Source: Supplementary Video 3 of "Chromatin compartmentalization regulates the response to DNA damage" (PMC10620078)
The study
The authors use human DIvA cells (U2OS-derived), in which hydroxytamoxifen lets the AsiSI enzyme cut the genome at known sites, and ask how chromosomes are organised in the nucleus after double-stranded DNA breaks.

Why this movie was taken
It is one of six live examples used to follow the behaviour of repair foci. The cells express 53BP1-GFP (white/grey), a repair protein that accumulates on chromatin around breaks. It is a single 3D rendering of a small cropped nuclear volume (about 4 x 4.5 x 2.5 µm), taken by super-resolution random illumination microscopy, corrected for bleaching and drift. The box carries axes in µm (X red, Z blue; the green axis is hard to read). One volume every 40 s for about 32 min (48 frames); no clock is printed. The time after break induction at which this movie starts is not stated for this file. No inhibitor or knockdown is mentioned.

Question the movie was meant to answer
How do individual 53BP1 foci behave over about half an hour, in position, shape, size and number, if they change at all?

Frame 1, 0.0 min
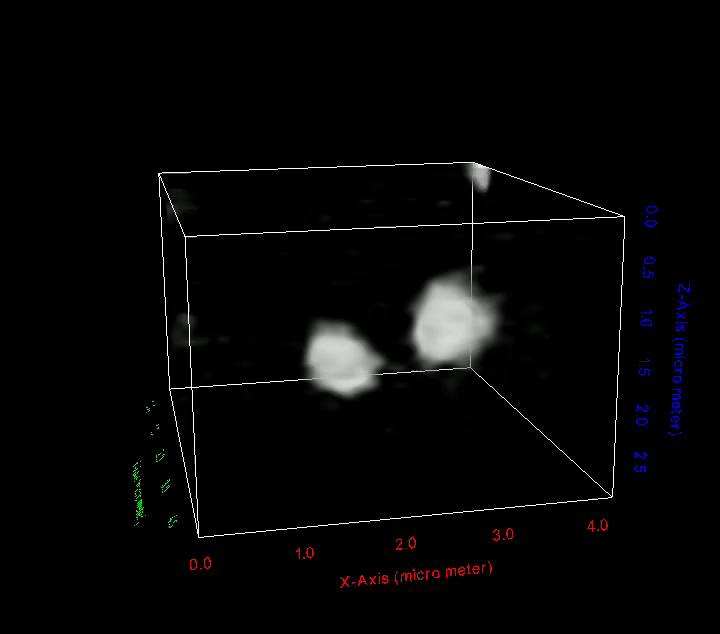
This small volume of a DIvA cell nucleus holds chromatin that has already responded to damage: 53BP1-GFP is concentrated in two compact foci, each roughly 0.7 to 0.9 µm across, with little signal in the nucleoplasm between them. From other work, AsiSI cuts activate the kinase ATM, which phosphorylates H2AX over up to about a megabase of flanking chromatin. MDC1, RNF8 and RNF168 then act there to ubiquitinate H2A, and 53BP1 binds that mark together with methylated H4K20. Each focus is therefore a damaged chromatin domain coated with many 53BP1 molecules, far larger than the break itself, and it restrains end resection. 53BP1 also self-associates, and in other studies its foci show liquid-like behaviour.

The larger focus has an uneven outline with a dimmer bulge on one flank, which could be looped chromatin or a second domain packed against it. The smaller focus tapers toward its neighbour, but a dark gap of a few tenths of a micrometre, as projected, still separates them. Part of another focus is cut off at the volume's edge. Whether either body holds one break or several cannot be told from 53BP1 alone. The movie will test whether such domains stay put, change shape, exchange material, merge, split or dissolve.

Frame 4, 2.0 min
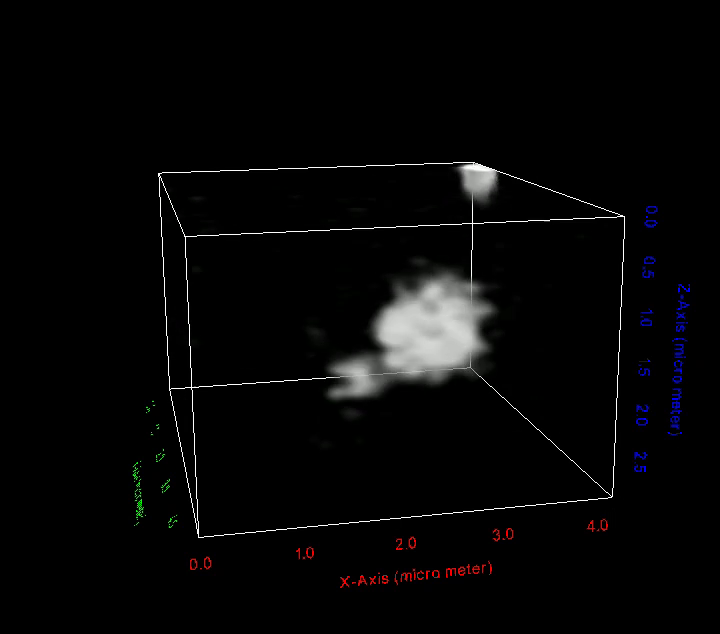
The two damaged domains have come together and appear to be fusing. The smaller focus drifts toward its neighbour, narrowing the gap by 1.4 min. By 2.0 min it is a thin, forked remnant joined to the larger body by a 53BP1 bridge, while that body has broadened on the facing side to over 1 µm. Most of the change falls within one 40 s step.

The approach, a few tenths of a micrometre, is within reach of ordinary constrained chromatin motion, so no directed pull is required. Once the coats touch, 53BP1 self-association probably holds them together. Because 53BP1 exchanges on and off chromatin, the signal may be redistributing faster than the DNA moves, and the smaller focus could partly be dissolving as its neighbour grows. One fixed viewing angle also leaves some overlap in depth possible.

The larger focus looks two-lobed at 0.7 min but not clearly so at 1.4 min, so its substructure is labile.

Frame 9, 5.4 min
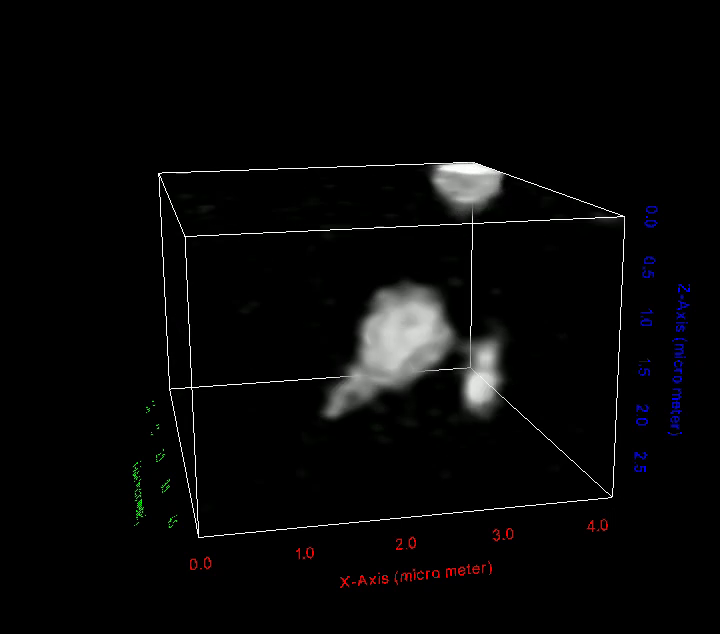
The two damaged domains are held in an unstable contact rather than fusing smoothly. At 2.7 min a dark gap reopens between them, so the bridge at 2.0 min was not clearly a committed merger. The main body has an unusually straight upper edge at that one time point, so movement between optical slices may exaggerate the gap. They rejoin by 3.4 min and stay linked, with the smaller domain now a tapering tail whose tip nearly detaches at 4.8 min. Rapid break-and-rejoin would fit chromatin tethers jostling while 53BP1 binds and unbinds. The main body loses its ragged outline from 4.1 min and is fairly round by 5.4 min, as cohesive 53BP1 assemblies might be, though chromatin compaction could do the same.

A third 53BP1 body appears on the opposite flank, faint at 4.8 min and bright and two-lobed at 5.4 min, with a wisp toward the main focus. The main focus does not dim as it brightens, so shedding is unlikely. New 53BP1 assembly and a preformed focus moving in both fit; it shows no flat cut face to mark an entry. The edge-cut focus also enlarges as the main body shifts, so some shared nuclear movement may contribute.

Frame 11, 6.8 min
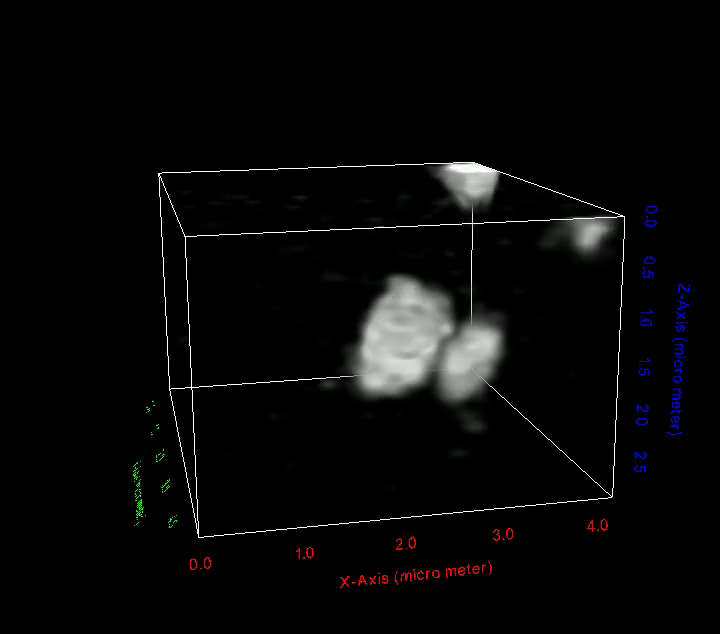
The smaller domain of the original pair has lost its separate identity, and the main domain is now meeting a new partner. The 53BP1 tail breaks down within one 40 s step, leaving only faint scraps beside a rounded main body at 6.1 min. By 6.8 min that body has lengthened to roughly 1.2 µm and fills some of the space toward the former tail. This fits partial absorption, but the scraps suggest some 53BP1 also dispersed. The underlying chromatin need not have moved in or been repaired.

The third body condenses into a bright, elongated mass at 6.1 min, then becomes a broader, dimmer oval by 6.8 min, close against the main body with only a narrow dark seam between them. It gains far more 53BP1 signal by 6.1 min than the main body loses, so it is not simply shed material; rapid new recruitment and a preformed focus moving in remain equally possible. A fourth focus emerges at the crop boundary while the edge-cut focus narrows, so material is probably crossing the borders, and the count here is not the nuclear total.

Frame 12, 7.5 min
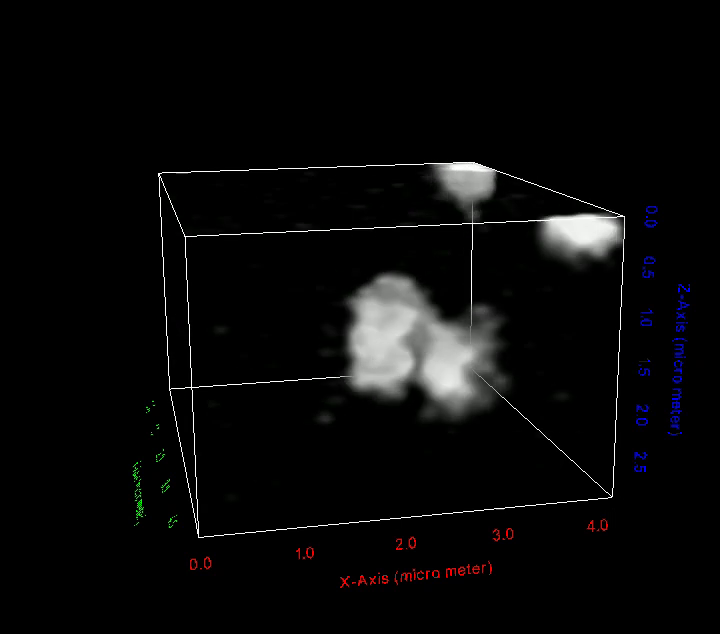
The main damaged domain and the third body have now joined, the second such contact in this volume. The dark seam at 6.8 min is replaced along much of its length by intermediate 53BP1 signal, while a cleft persists at one end, so two lobes remain distinct. Coats that touch and bridge before their cores mix would fit self-associating 53BP1 on chromatin that is still tethered. The earlier pair bridged and then separated again, so this contact may also be reversible, and overlap in depth could fill part of the seam.

The third body has also lost its smooth oval outline: its brightest part lies nearer the main body, with a dim, ragged fringe on the far side. That fringe may be looser chromatin trailing behind or 53BP1 unbinding.

The fourth focus becomes large and bright within 40 s, with a flat face at the crop border, which favours a preformed focus moving in over new assembly.

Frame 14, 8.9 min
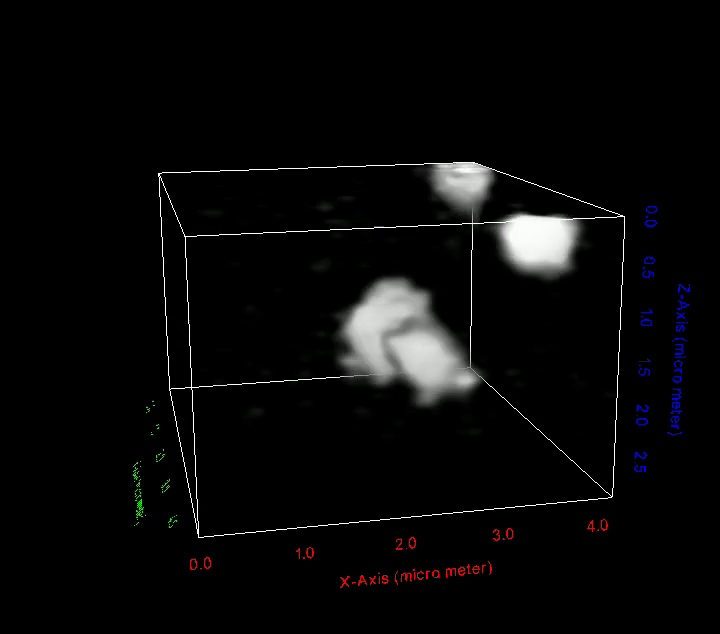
The main damaged domain and the third body are now pressed together along a longer front, but they have not mixed. The third body shifts about 0.3 µm into its neighbour and, by 8.9 min, sits as a compact block partly wrapped by a crescent of the main body. A thin, dimmer 53BP1 seam still runs between them, which fits two chromatin domains adhering through their coats while their cores stay separate. Because one body may lie in front of the other, some of this apparent nesting could be overlap in depth.

The ragged fringe thins at 8.2 min and is gone by 8.9 min, leaving a small bright knob. It was probably drawn in, though 53BP1 unbinding could also clear it.

The fourth focus moves about 0.4 µm toward the pair, mostly after 8.2 min, and shows more of a rounded body while still cut flat by the border. This strengthens the case for a preformed focus entering. The edge-cut focus barely moves, so a uniform shift of the whole volume is unlikely.

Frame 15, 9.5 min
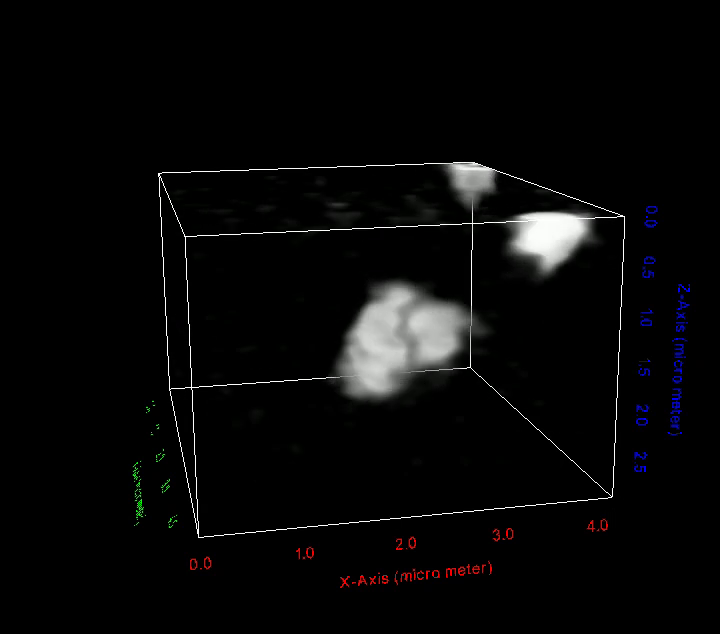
The two joined domains reorganize around their contact without separating or mixing. Within 40 s the main body changes from a crescent into a lumpy column a little over 1 µm long. The third body becomes shorter and rounder and swings about 0.2 µm along the interface to lie beside it. The dim 53BP1 seam persists but is now a gently wavy line, so the wrapping at 8.9 min was either short-lived or partly overlap in depth. Domains that slide or roll against each other while keeping their boundary fit weak, rapidly renewed 53BP1 contacts between separately tethered chromatin. A pair of simple liquid drops would be expected to round up together, though slow mixing is not excluded.

The bright knob is gone and only a faint wisp remains on the third body's outer side, so absorption and 53BP1 loss both remain possible. The fourth focus shifts slightly away and becomes pointed, so its earlier approach was not sustained. The edge-cut focus narrows, perhaps by partly leaving the crop.

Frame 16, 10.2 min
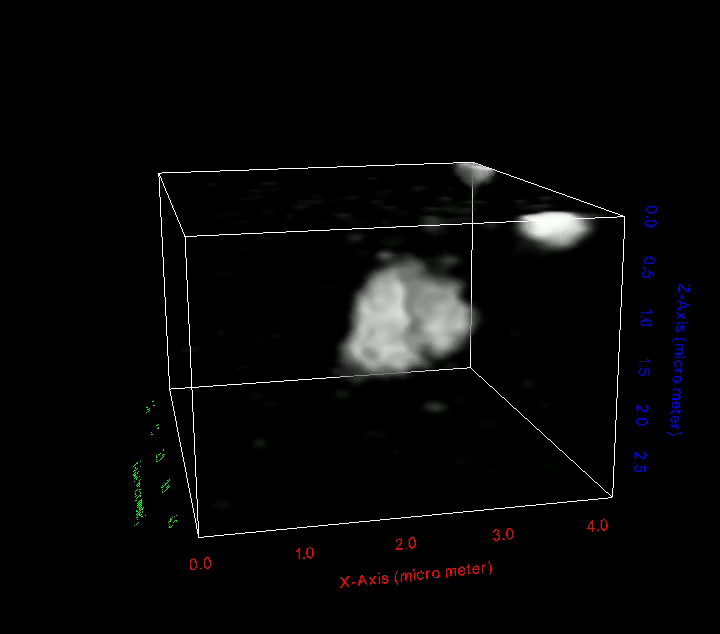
The whole group of damaged domains probably moves together here: the joined pair and both border-cut foci all shift by roughly 0.25 µm in the same direction within 40 s. Nuclear movement or residual drift would explain this, so the shrinkage of the border foci, now thin caps, is most likely exit from the crop rather than 53BP1 loss. Some earlier border changes may share that cause.

Beyond this shift, the contact between the two joined domains becomes more continuous. Along about half the front the dim seam gives way to a broad zone of intermediate 53BP1 signal on the third body's side, while a notch persists at the opposite end. The third body spreads, its brightest part now away from that zone, which fits a loosening or redistributing coat more than completed mixing; overlap in depth could contribute. The main body shows small dim pits, suggesting uneven 53BP1 density. Faint specks nearby could be shed 53BP1, but similar specks elsewhere suggest background.

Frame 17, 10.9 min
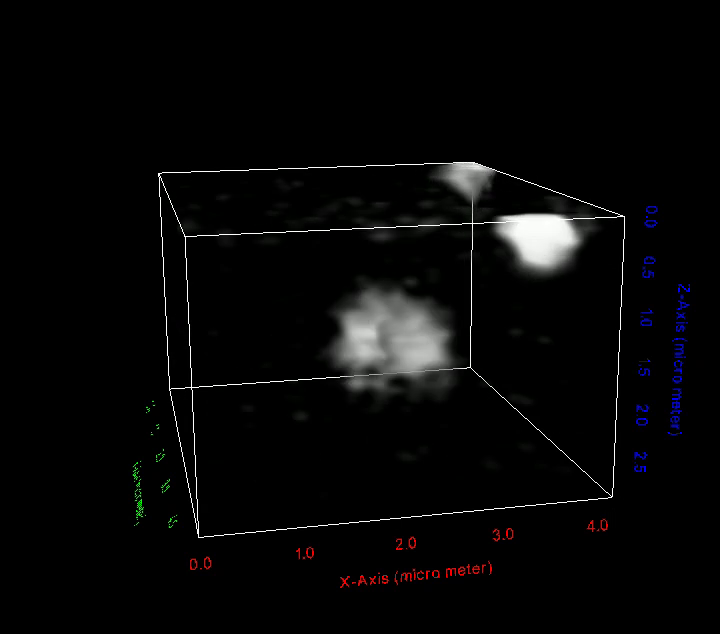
The joined pair of damaged domains loses its compact 53BP1 coat and frays within one 40 s step. The main body shrinks from a tall column to a bright patch about half as long, the third body becomes the broader lobe, and dim, ragged signal surrounds both, with loose scraps along one side. The seam survives only as a short cleft, with continuous intermediate signal past one end, so the coats are now more widely connected while the cores remain distinguishable. This could reflect 53BP1 unbinding and redistributing or chromatin loosening at the domain edges. Repair cannot be inferred, and because the texture is streaky, motion while the stack was being acquired may exaggerate the fraying.

All foci also shift back, mainly along Z, by about 0.2 to 0.3 µm. Both border-cut foci re-enlarge as they re-enter, confirming that their shrinkage at 10.2 min was mostly exit from the crop. The fourth focus stays dense and very bright, so a uniform loss of 53BP1 or of signal does not explain the pair's dimming.

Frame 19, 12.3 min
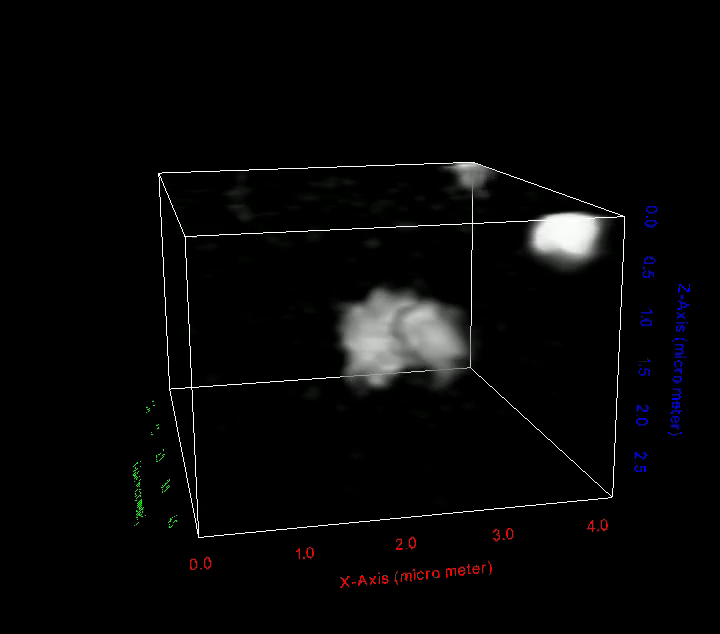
The joined domains recover from the fraying within 40 s and regain a clear boundary, so they are still adhering rather than merging. By 11.6 min the main body is again a tall, lumpy column and most of the loose scraps are gone. The dim 53BP1 seam now runs obliquely along much of the front to a cleft. By 12.3 min the third body has drawn into a smooth, tilted oval, outlined by a curved seam where the main body arches around it, with only a dim wisp trailing below.

Such quick recovery argues against progressive 53BP1 loss at 10.9 min. The coat probably loosened and regathered on persisting modified chromatin, or motion during acquisition exaggerated the fraying. The wider connection seen then was not a step toward mixing. Separate chromatin scaffolds could keep the boundary, though rotation could also expose it.

The fourth focus moves roughly 0.25 µm away, more than the pair shifts, so part of this motion is probably its own. The edge-cut focus shrinks, perhaps by leaving the crop.

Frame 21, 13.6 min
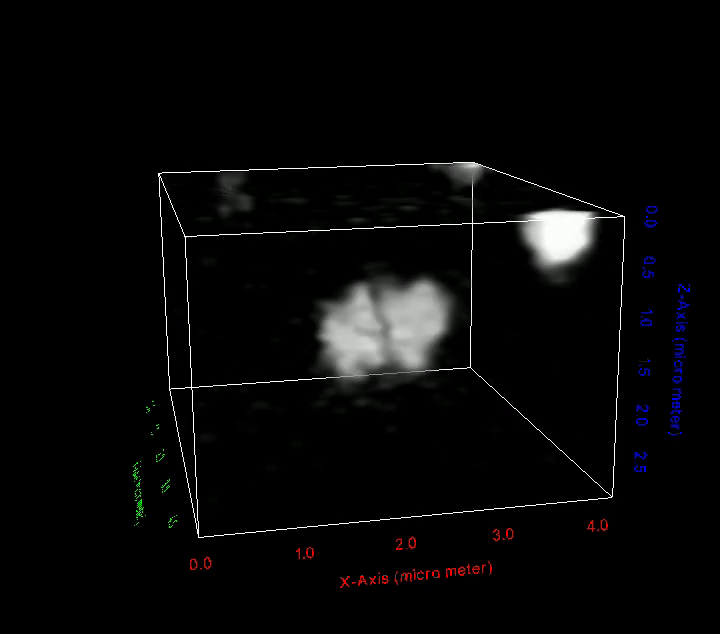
The two domains stay adhered but swing from a nested to a side-by-side arrangement, and their boundary becomes clearer rather than dissolving. By 12.9 min the third body has turned upright and the main body no longer arches around it. The 53BP1-poor seam straightens, and by 13.6 min it runs almost the full length of the contact, opening into a notch at one end. The third body broadens until the two lobes are nearly equal. Its widening could be chromatin spreading or rotation exposing a different face.

A second, fainter cleft branches from the seam into the main body. In other studies 53BP1 foci consist of smaller chromatin nanodomains, so this may be internal substructure, though its persistence is untested.

After about six minutes of contact, fast reshaping without mixing favours adhesive coats on separate chromatin scaffolds over free liquid coalescence.

The pair ends about 0.2 µm from its earlier position. The edge-cut focus nearly vanishes, then partly returns, while a dim body near another border becomes clearer; border crossing probably explains both.

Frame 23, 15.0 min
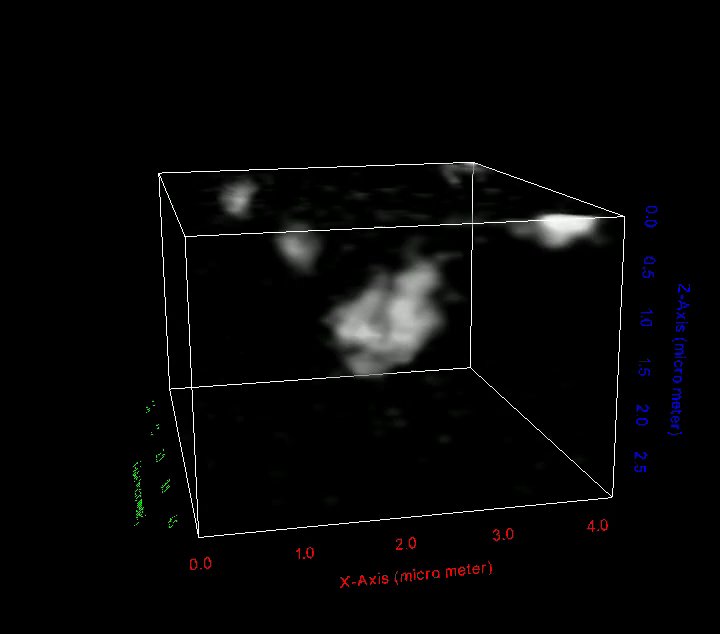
The adhered domains swing again, and the clean boundary of 13.6 min breaks down, so its sharpness partly reflected orientation. By 14.3 min the pair lies diagonally. The lobe nearer the fourth focus turns dim and streaky, while its partner keeps a brighter core and continuous 53BP1 signal bridges the former seam. By 15.0 min they form one lumpy mass, linked around a dim pocket with a cleft above it, and wisps trail from one end. This could be partial coat mixing, but rotation and overlap remain possible, since two brighter lobes persist. The branching cleft is no longer recognizable, so it was not stable substructure.

A separate body about 0.4 µm across gathers where faint scraps lay at 14.3 min, while the dim border body becomes compact and brighter. New 53BP1 assembly and entry from outside the crop both fit.

The fourth focus shrinks to a cap at the border, probably leaving the volume, though 53BP1 loss may contribute. It retreats farther than the pair shifts, so shared drift alone is insufficient.

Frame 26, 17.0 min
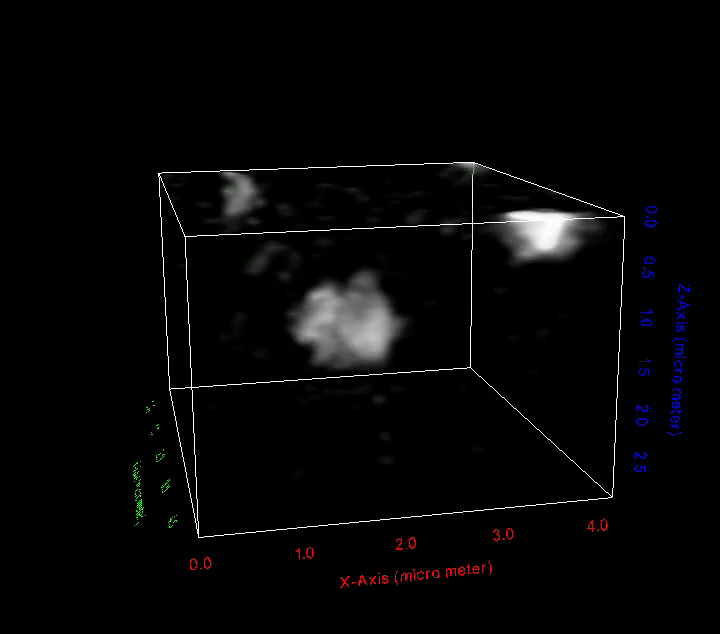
The two adhered domains separate their cores again and then pack together, so the lumpy mass at 15.0 min was not completed mixing. By 15.7 min a dim cleft divides two lobes, one with a bright horseshoe-shaped core. The pair shortens by 16.3 min, and a small, dim 53BP1 body lies just off one lobe. By 17.0 min the pair is a compact mass about 1.1 µm across. Its seam is shallow but still ends in a notch, and a knob sits near where the small body was. That body was probably a loop or coat fragment that pinched away and rejoined, which fits reversible 53BP1 bridging between persistent chromatin scaffolds.

The separate 0.4 µm body fades to scraps within two minutes, so it was short-lived as a focus. Either 53BP1 dispersed or the body left the volume; repair cannot be inferred.

The fourth focus re-enlarges and stays bright, so its cap at 15.0 min reflected exit more than 53BP1 loss. It and the pair both shift roughly 0.3 µm sideways in the last step, suggesting shared nuclear motion or residual drift.

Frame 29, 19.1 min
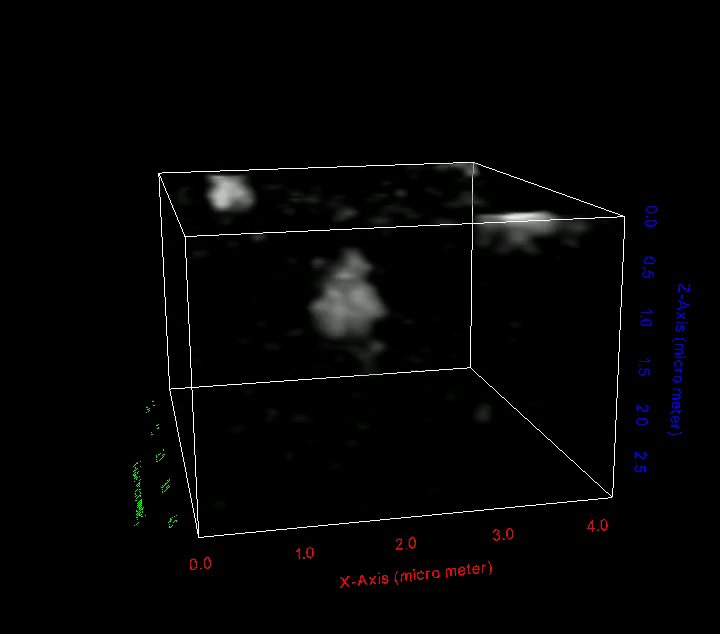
The two adhered domains lose their visible boundary here and become a single, smaller 53BP1 body, the strongest candidate yet for their merging. At 17.7 min the seam gives way to an angular, streaky mass. By 18.4 min it is a rounded body with a brighter rim on one side and no clear second core. By 19.1 min the main part is only about 0.8 µm across, with a knob joined by a neck and a nearly detached wisp on the opposite side.

The body is both smaller and dimmer, so simple merging that kept all its 53BP1 does not fit well. Some 53BP1 has probably unbound, or one lobe now lies behind the other. The knob could be a chromatin loop or a leftover of one domain. Repair cannot be inferred.

In the last step the pair and the fourth focus both shift along Z, by about 0.2 µm for the pair. Partial exit therefore probably explains why the fourth focus is again a thin, spiky cap. The body near the opposite border instead becomes compact and brighter, so not everything is losing 53BP1.

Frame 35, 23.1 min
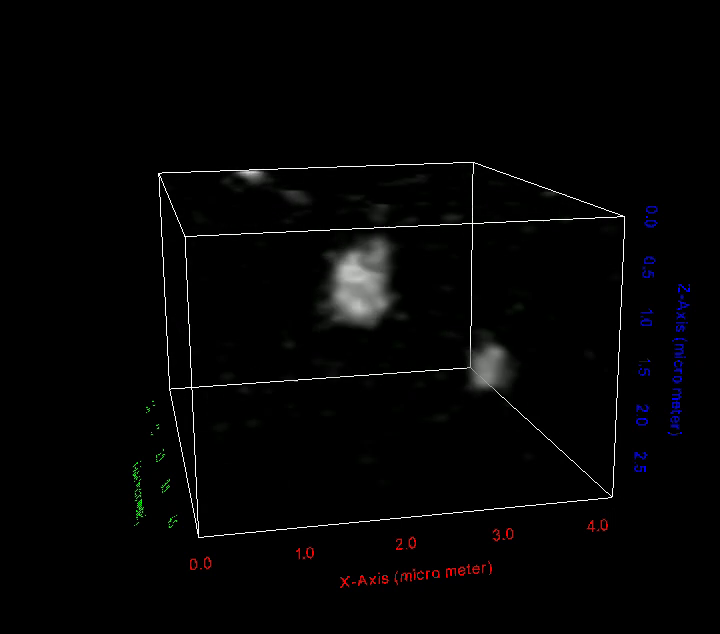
The two adhered domains, which looked like one body at 19.1 min, show separate parts again, so that apparent merger was not clearly completed mixing. Their joint 53BP1 mass is rounded at 19.7 min, then extends a protrusion that broadens by 21.1 min. By 21.8 min a dark cleft divides a compact block from a crescent. The block's straight lower edge suggests movement between optical slices, which may exaggerate that cleft. The parts reconnect around a dim pocket at 22.5 min and pack into a brighter, upright body about 1 µm tall by 23.1 min, leaving only a short notch. The crescent may be the old partner rotating back into view, or a chromatin loop extruded from a merged domain. The projected 53BP1 signal swings up and down, ending about half again higher than at 19.1 min yet only about a third of its level at 13.6 min, so the loss is uneven rather than undone.

A new focus appears away from the pair: faint scraps at 21.8 min become a bright, irregular body at 22.5 min and a rounder one, roughly 0.4 µm across, by 23.1 min. Local assembly or entry across a nearby border both fit. The fourth focus disappears by 20.4 min, and the opposite border body shrinks to a cap as it shifts, so both probably exited.

